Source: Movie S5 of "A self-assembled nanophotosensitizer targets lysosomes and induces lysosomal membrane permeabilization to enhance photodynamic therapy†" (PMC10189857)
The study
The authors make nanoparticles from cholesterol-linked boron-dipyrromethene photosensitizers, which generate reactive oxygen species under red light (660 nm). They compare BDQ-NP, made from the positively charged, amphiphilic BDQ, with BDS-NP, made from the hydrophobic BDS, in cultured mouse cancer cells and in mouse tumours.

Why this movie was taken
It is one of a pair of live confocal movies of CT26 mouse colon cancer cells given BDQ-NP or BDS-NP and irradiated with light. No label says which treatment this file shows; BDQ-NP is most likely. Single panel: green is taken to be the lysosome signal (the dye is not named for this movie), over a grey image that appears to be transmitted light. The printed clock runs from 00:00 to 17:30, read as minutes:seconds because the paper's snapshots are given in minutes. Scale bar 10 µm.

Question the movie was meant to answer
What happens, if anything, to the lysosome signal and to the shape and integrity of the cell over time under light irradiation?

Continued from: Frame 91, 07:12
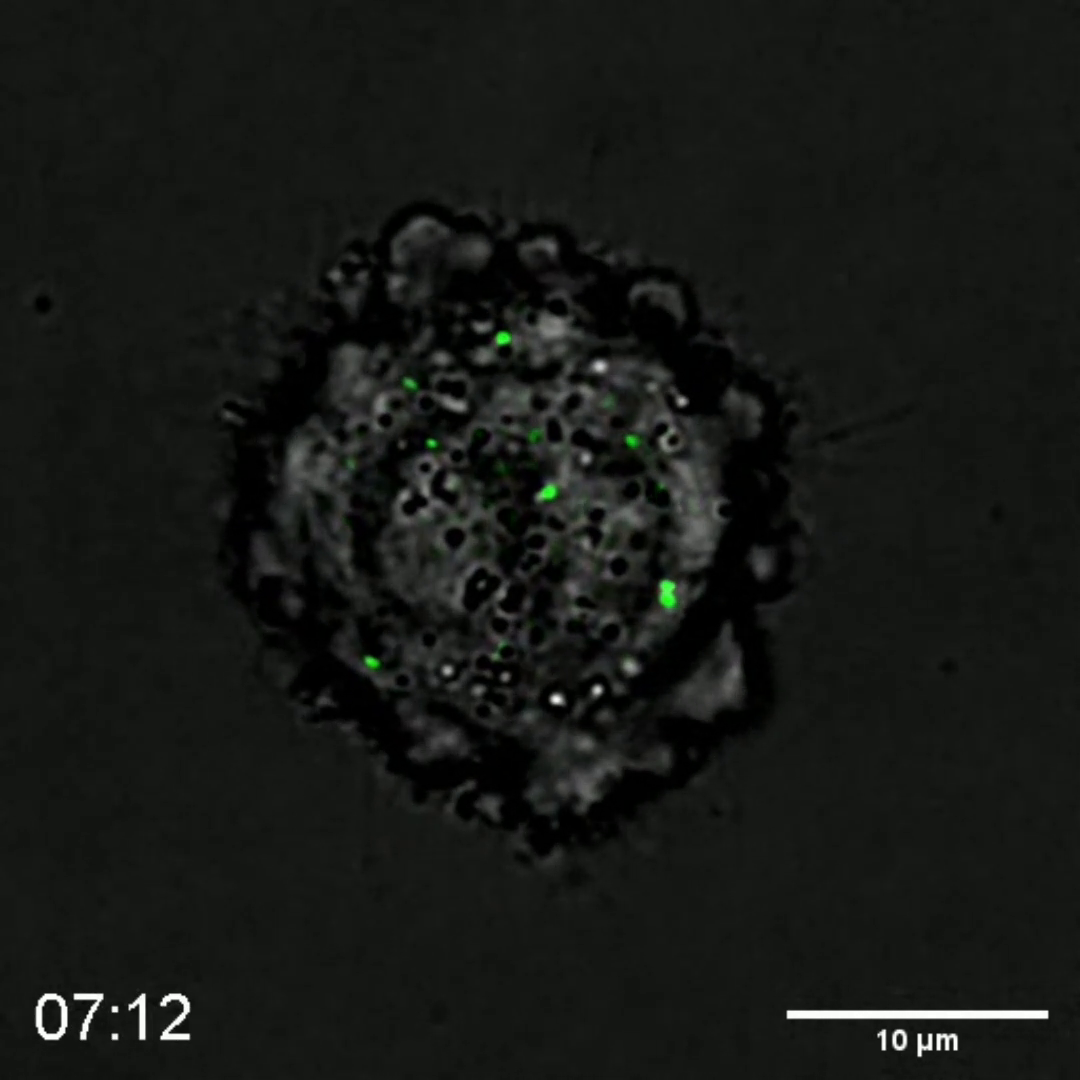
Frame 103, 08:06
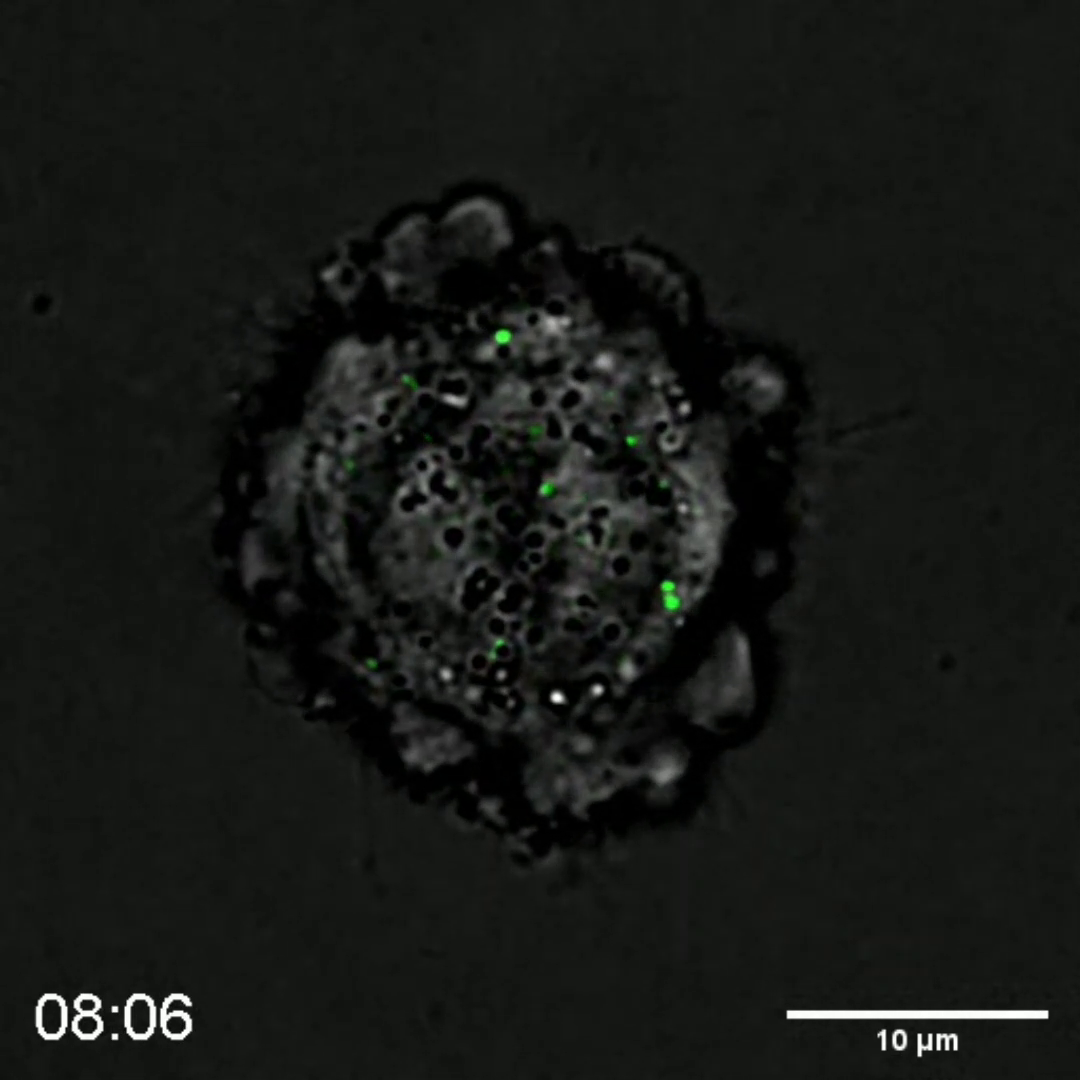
The cell keeps blebbing, and the weakened zone now reaches most of its circumference. At the top a second lobe swells beside the older one, the upper-right bleb broadens, and a bleb on the right flank grows from a small bulge to about 2 to 3 µm. New blebs appear along the lower right and, by 07:48, as a thin-walled pocket at the lower left. Such scattered sites suggest cell-wide cortical failure or rising internal pressure rather than one local injury. The bleb that had replaced the first one on the right margin shrinks and fades while its neighbours grow, so retraction, passage of fluid elsewhere or a shift out of focus is possible, but most blebs persist. Their rims remain visible, with no sign of rupture.

Lysosomes fade at different speeds: the lower-left survivor loses its signal gradually, whereas the central one nearly holds until 08:00 and then falls by about half within 12 seconds. Adjacent granules stay sharp, but they also did when this organelle faded and recovered earlier, so the new drop could be leakage, pH loss or a small movement in depth. The top punctum stays bright, and the lower-right pair resolves into two organelles, which argues against their having fused.

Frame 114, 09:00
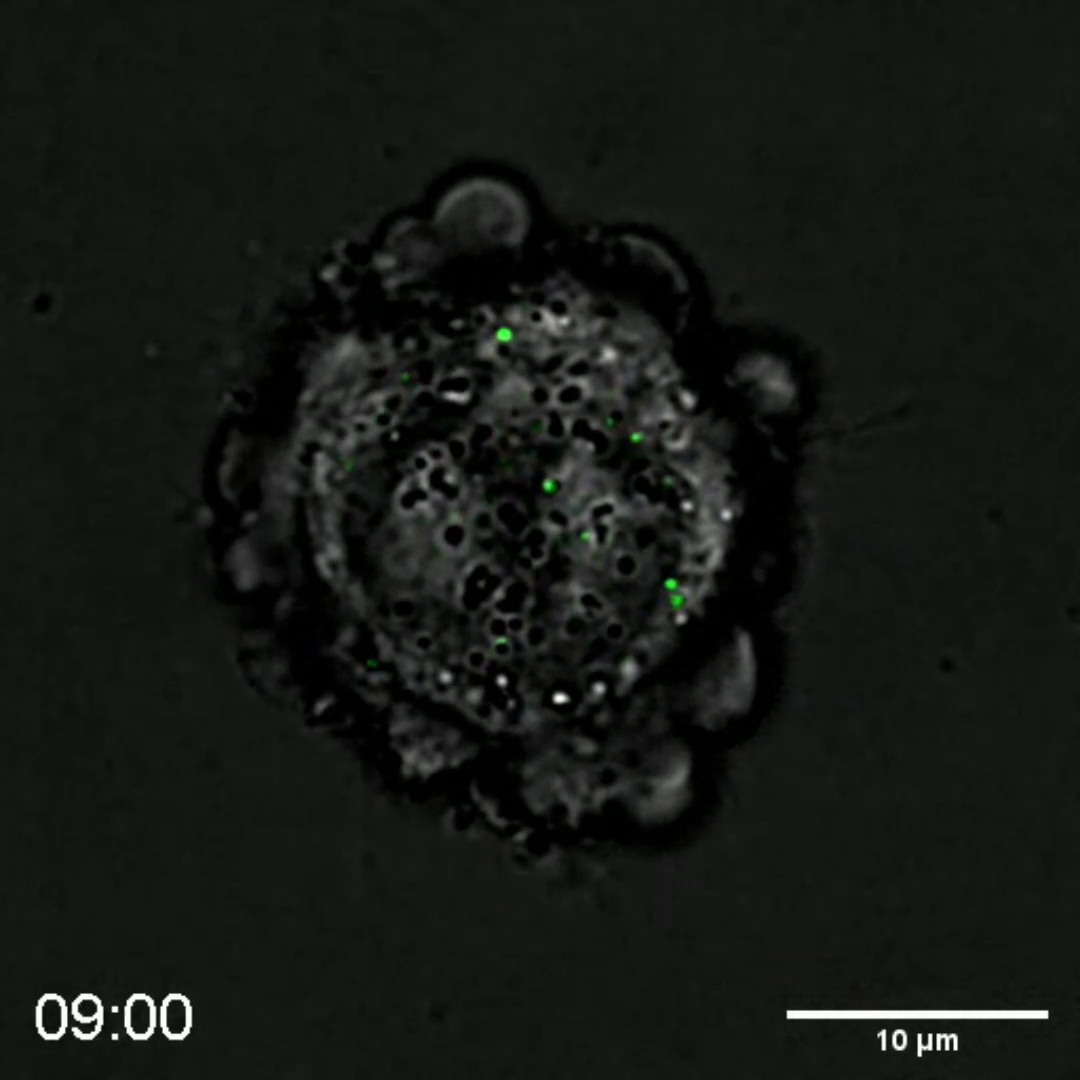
The cell's existing blebs keep inflating rather than retracting, so pressure is still driving fluid into pockets the cortex no longer holds. The main top bleb grows steadily from about 3 to 3.5 µm and becomes nearly spherical, as expected of membrane with little actin beneath it. The right-flank and lower-right blebs round up and enlarge, and a thin-walled bulge spreads along the left flank. Water influx through damaged membranes or failing ion pumps probably adds to the pressure, but the cell body does not clearly swell. The bleb rims stay closed and the granules remain inside, so gross rupture is still not evident.

The remaining lysosomes are weakening. The lower-right pair, among the longest survivors, fades slightly until about 08:48 and is clearly smaller and dimmer by 09:00, while an upper-left punctum fades gradually. The central lysosome nearly vanishes at 08:30 but is back by 08:42 at the reduced level it held after its earlier drop. A leaking organelle would not be expected to refill in 12 seconds, so this brief loss was probably a movement in depth, and part of the earlier drop may have been too. The top one stays bright, and a faint punctum right of centre becomes visible, possibly by drifting into focus.

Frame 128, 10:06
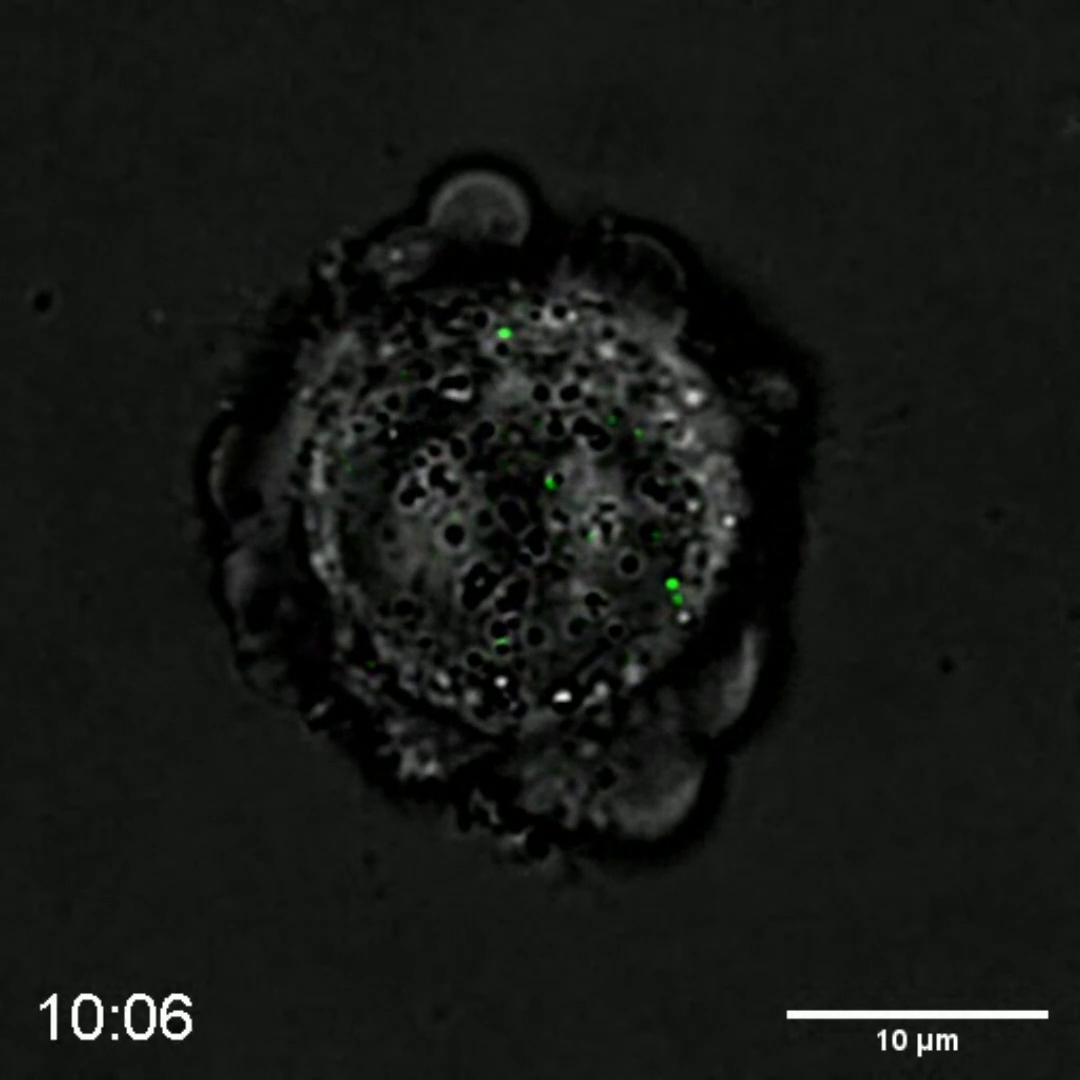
The cell's blebs are now diverging: pressure still inflates the weakest patch of cortex while others stall. The lowest bleb on the lower right swells steadily into a smooth dome roughly 4 µm across, whereas the main top bleb holds its size, perhaps because local pressure has equalised or its membrane reserve is nearly used up. The right-flank bleb shrinks and loses contrast, so some actomyosin may still pull membrane back, although the bleb could also be leaving the focal plane. Granular cytoplasm reaches the base of the upper-right bleb, but the larger rims stay closed, with no evident rupture.

Lysosomal loss is slow. The punctum right of centre fades gradually, and the lower member of the lower-right pair weakens while its partner and the top lysosome persist. The central lysosome almost disappears again at 09:36 and recovers by 09:48, a second brief reversal that fits small focal movements rather than leakage.

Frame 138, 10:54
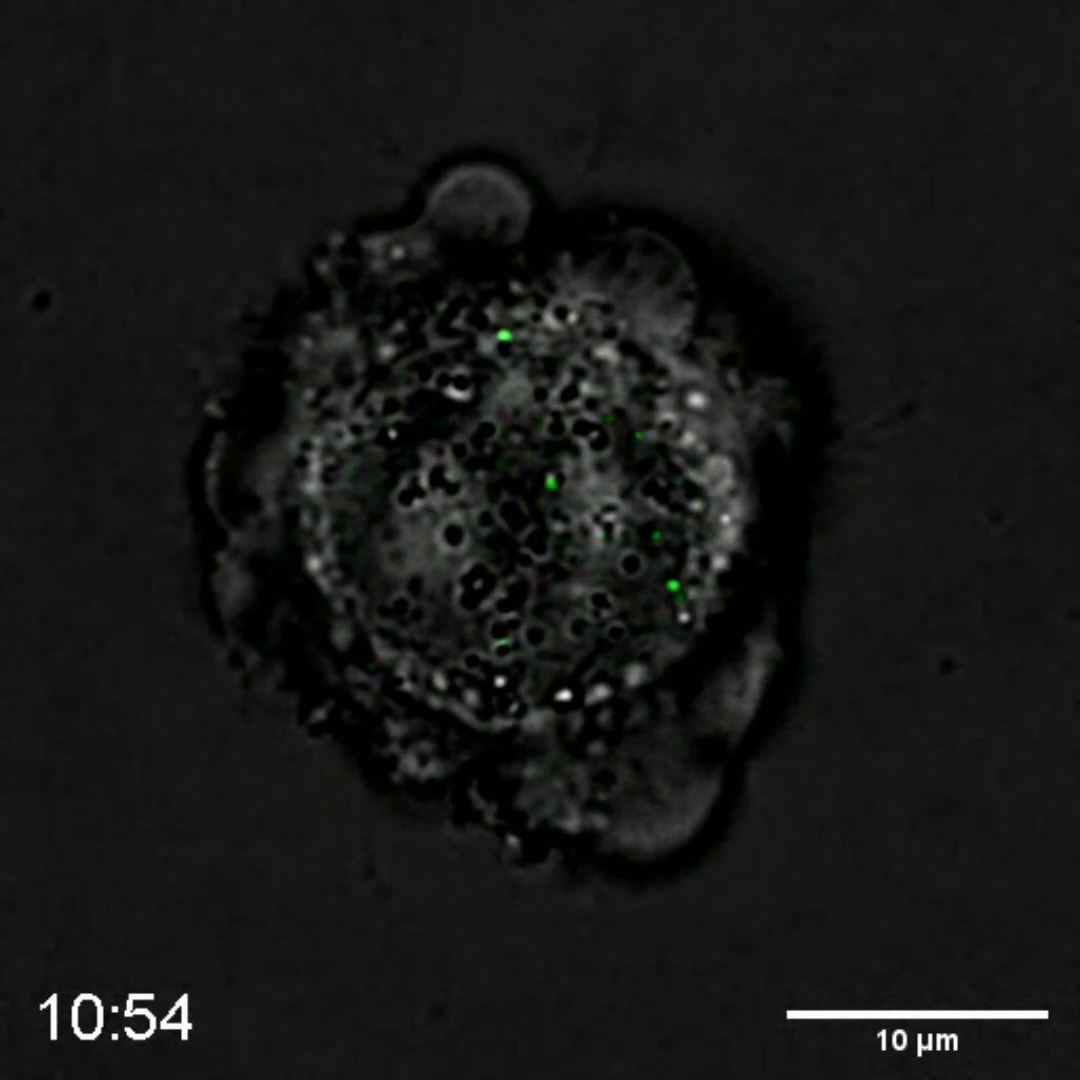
The cell's weakened surface is now letting cytoplasm spread into pockets that began nearly empty. Pale, streaked cytoplasm advances gradually into the upper-right bleb, whose rim also moves outward slightly. The cortex at its base has probably become discontinuous enough for cytosol to flow through, and the streaks could be remnant actin or membrane tethers, though they are unlabelled. The two lower-right blebs broaden and lose some of the contrast at their edges, while the main top bleb holds its size. The small right-flank bleb gives way to a ragged fringe, which fits partial retraction or collapse as well as movement out of focus. The outlines of the larger blebs remain traceable and granules stay largely inside, so rupture is still not evident.

The lower member of the lower-right lysosome pair fades gradually to a trace, while its partner, the top lysosome and the central one persist. Loss from one of two adjacent organelles favours individual leakage or pH failure over general bleaching, although a small tilt in depth is possible.

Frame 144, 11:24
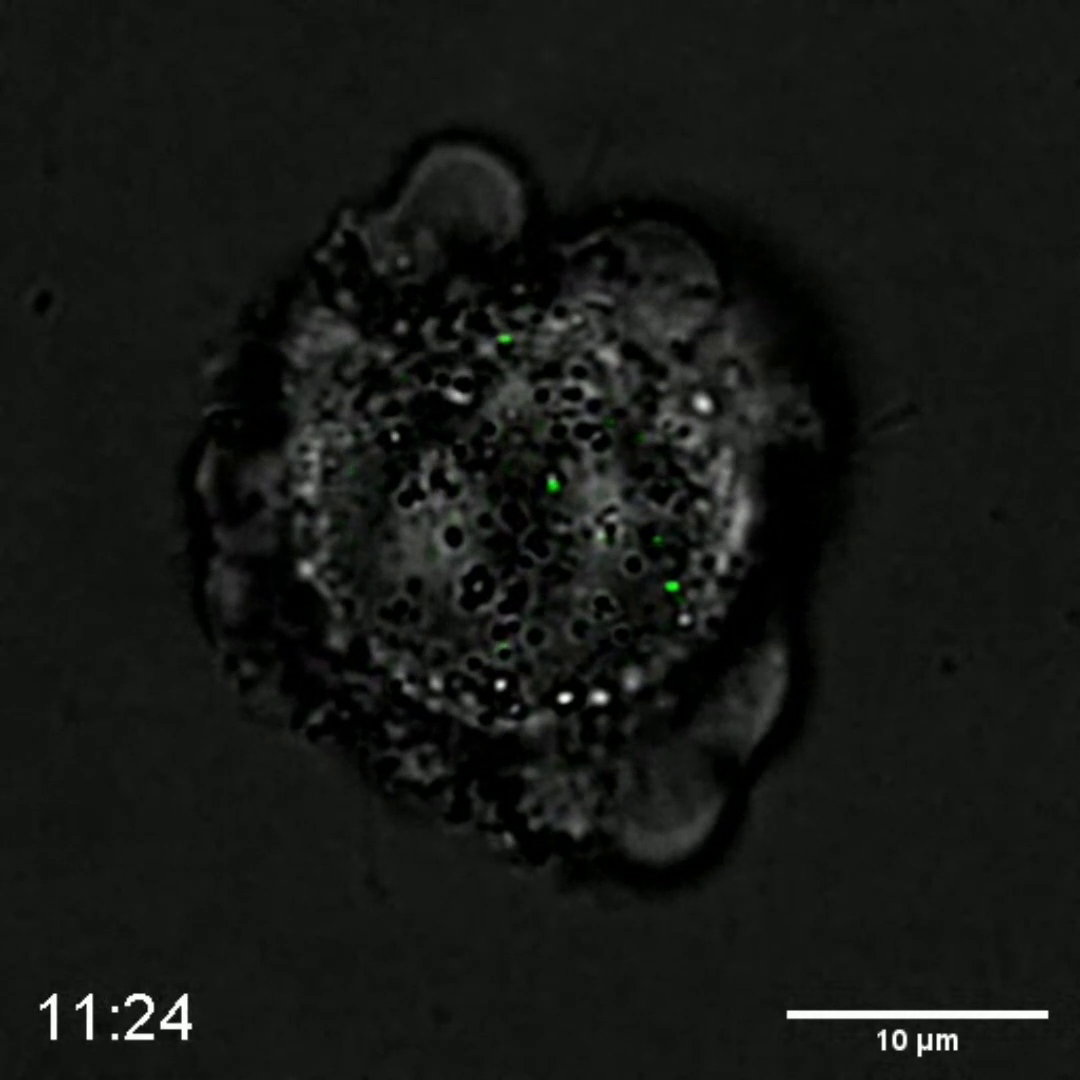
The cell's surface is giving way to pressure again, and blebs that had paused are growing. The main top bleb moves outward and widens from about 4 to 5 µm, mostly after 11:06, as its neck opens toward the neighbouring lobe. Its earlier pause was therefore not an exhausted membrane reserve; the attached cortex at the base has probably peeled further, freeing more membrane. The upper-right bleb also pushes out, and small granules now sit near its base where streaks stood, which fits a more open cortical barrier. The ragged right-flank fringe extends by about 1 µm, making the retraction or collapse I suggested less likely. The left-flank bulge and the upper of the two lower-right blebs edge outward too. This broad expansion suggests continuing water influx, still without evident rupture.

The top lysosome fades gradually, while the central one and the lower-right survivor keep their signal, so loss remains individual, although the top one could be tilting out of focus as the nearby surface deforms.

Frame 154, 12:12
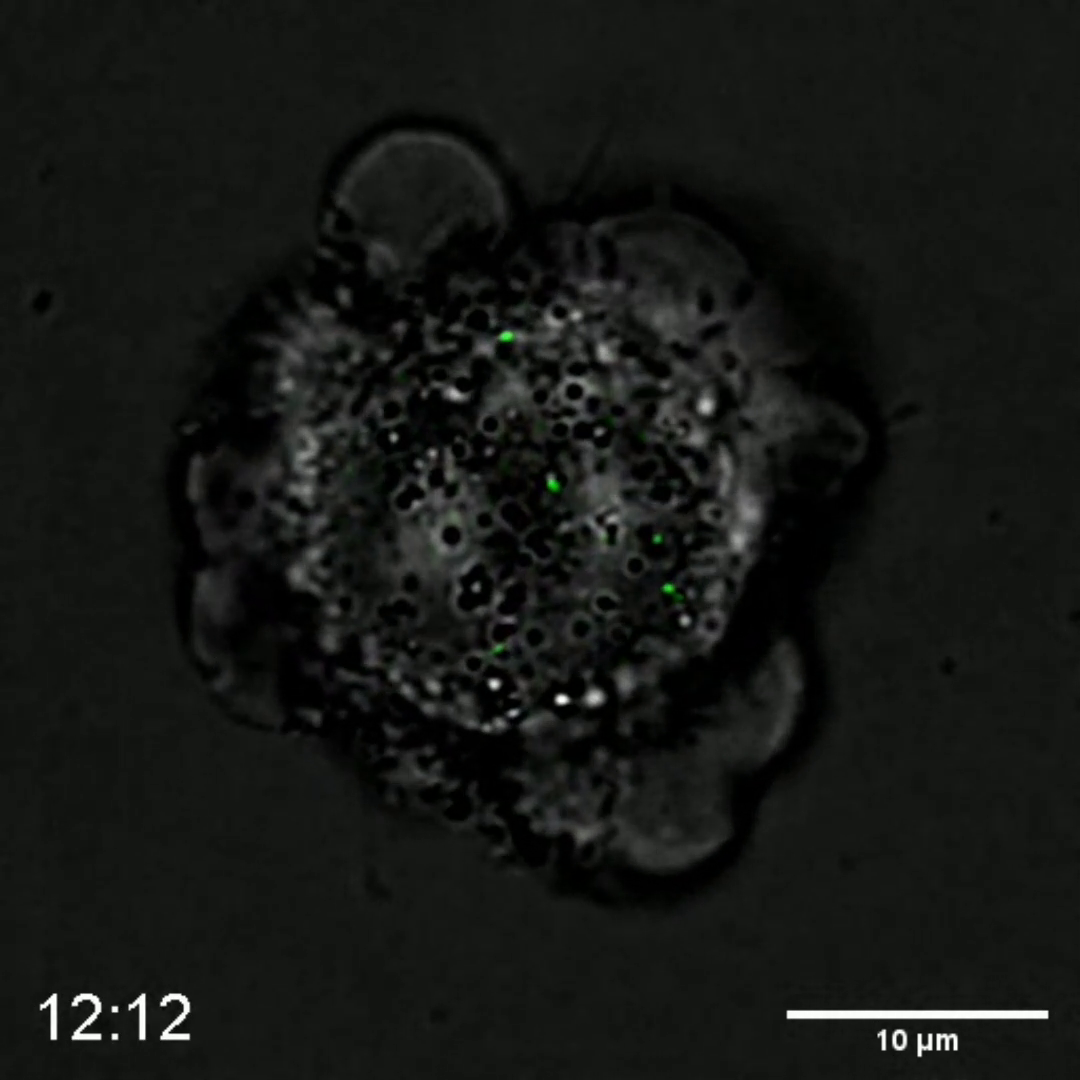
The cell's surface gives way more widely as separate detached patches join into larger ones. The main top bleb spreads sideways into the neighbouring lobe, and by 11:48 the two form one smooth dome about 7 µm wide, which then largely holds. The remaining cortical attachment between them has probably peeled away, letting pressure spread over a larger unsupported membrane. The right-flank fringe steadily becomes a pale lobe about 2 µm farther out, so active growth now explains it better than collapse. The left flank also bulges, and a thin-walled bleb becomes clear at the lower left. The upper-right bleb widens, with dark granules within its base, so its cortical barrier is probably open to organelles. Continuous rims still argue against gross rupture.

The top lysosome brightens again by 12:00, so its earlier fade was probably partly focal. The central one holds, while the lower-right survivor shrinks by 12:12, consistent with leakage, pH loss or slight movement in depth.

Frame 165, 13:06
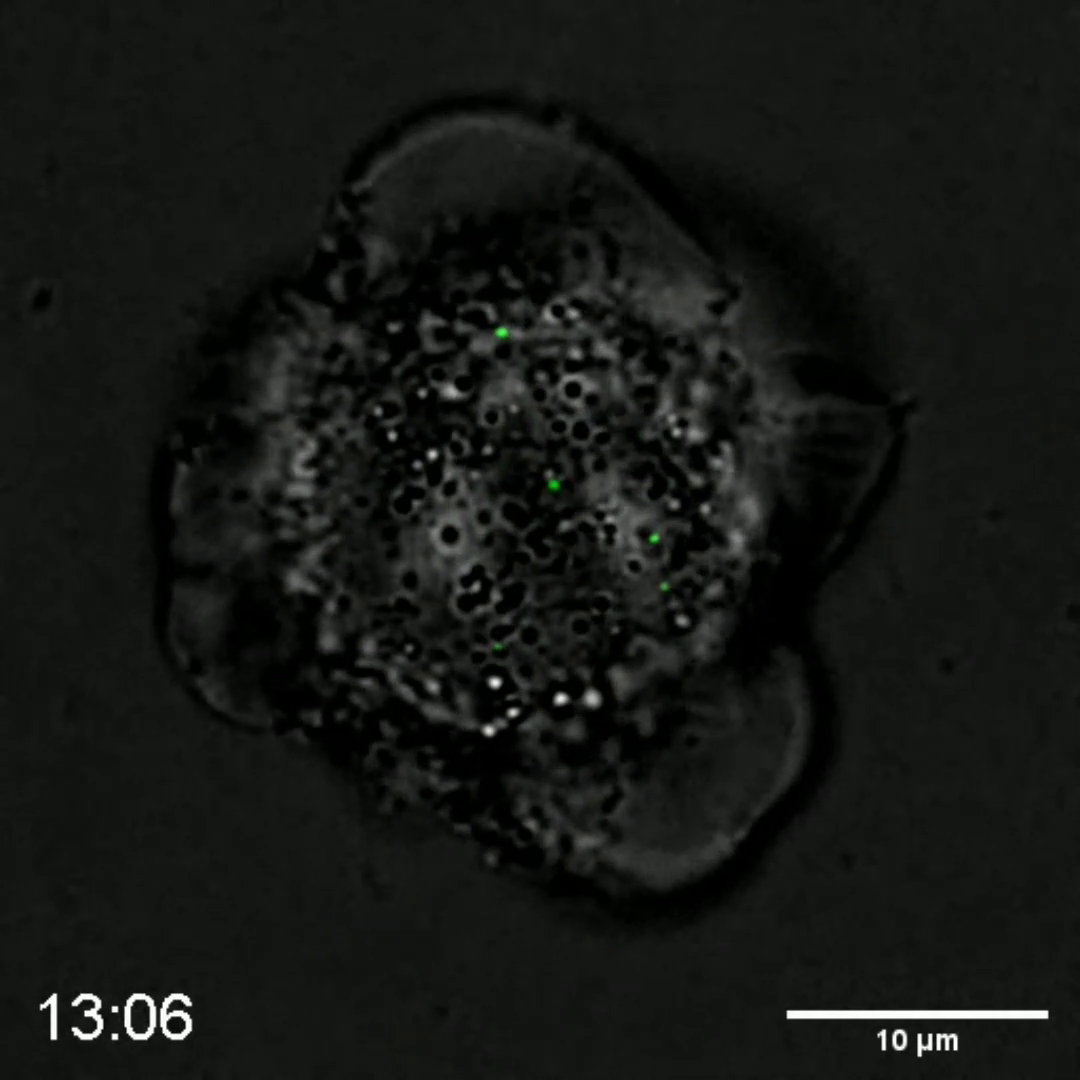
The cell's detached surface patches are joining on a larger scale, as the cortical attachments that separated them give way. The cleft between the main top bleb and the upper-right bleb persists to 12:18, is bridged by 12:30 and bulges outward by 12:48, leaving one dome about 15 µm across. Such a quick change suggests that the last membrane-cortex links there peeled in sequence, although membrane rising into focus could contribute. The two lower-right blebs become one smooth dome soon afterward, by 12:48. The right lobe extends about 1.5 µm into a taut point, probably where a retraction fibre still anchors the membrane. The granular core neither spreads nor shrinks clearly, so the added volume is mostly fluid, consistent with continuing water influx. Continuous rims argue against gross rupture.

The top and central lysosomes keep their marker and the one right of centre brightens slightly, but the lower-right survivor dims further, so loss remains individual, with focus still a possible contributor.

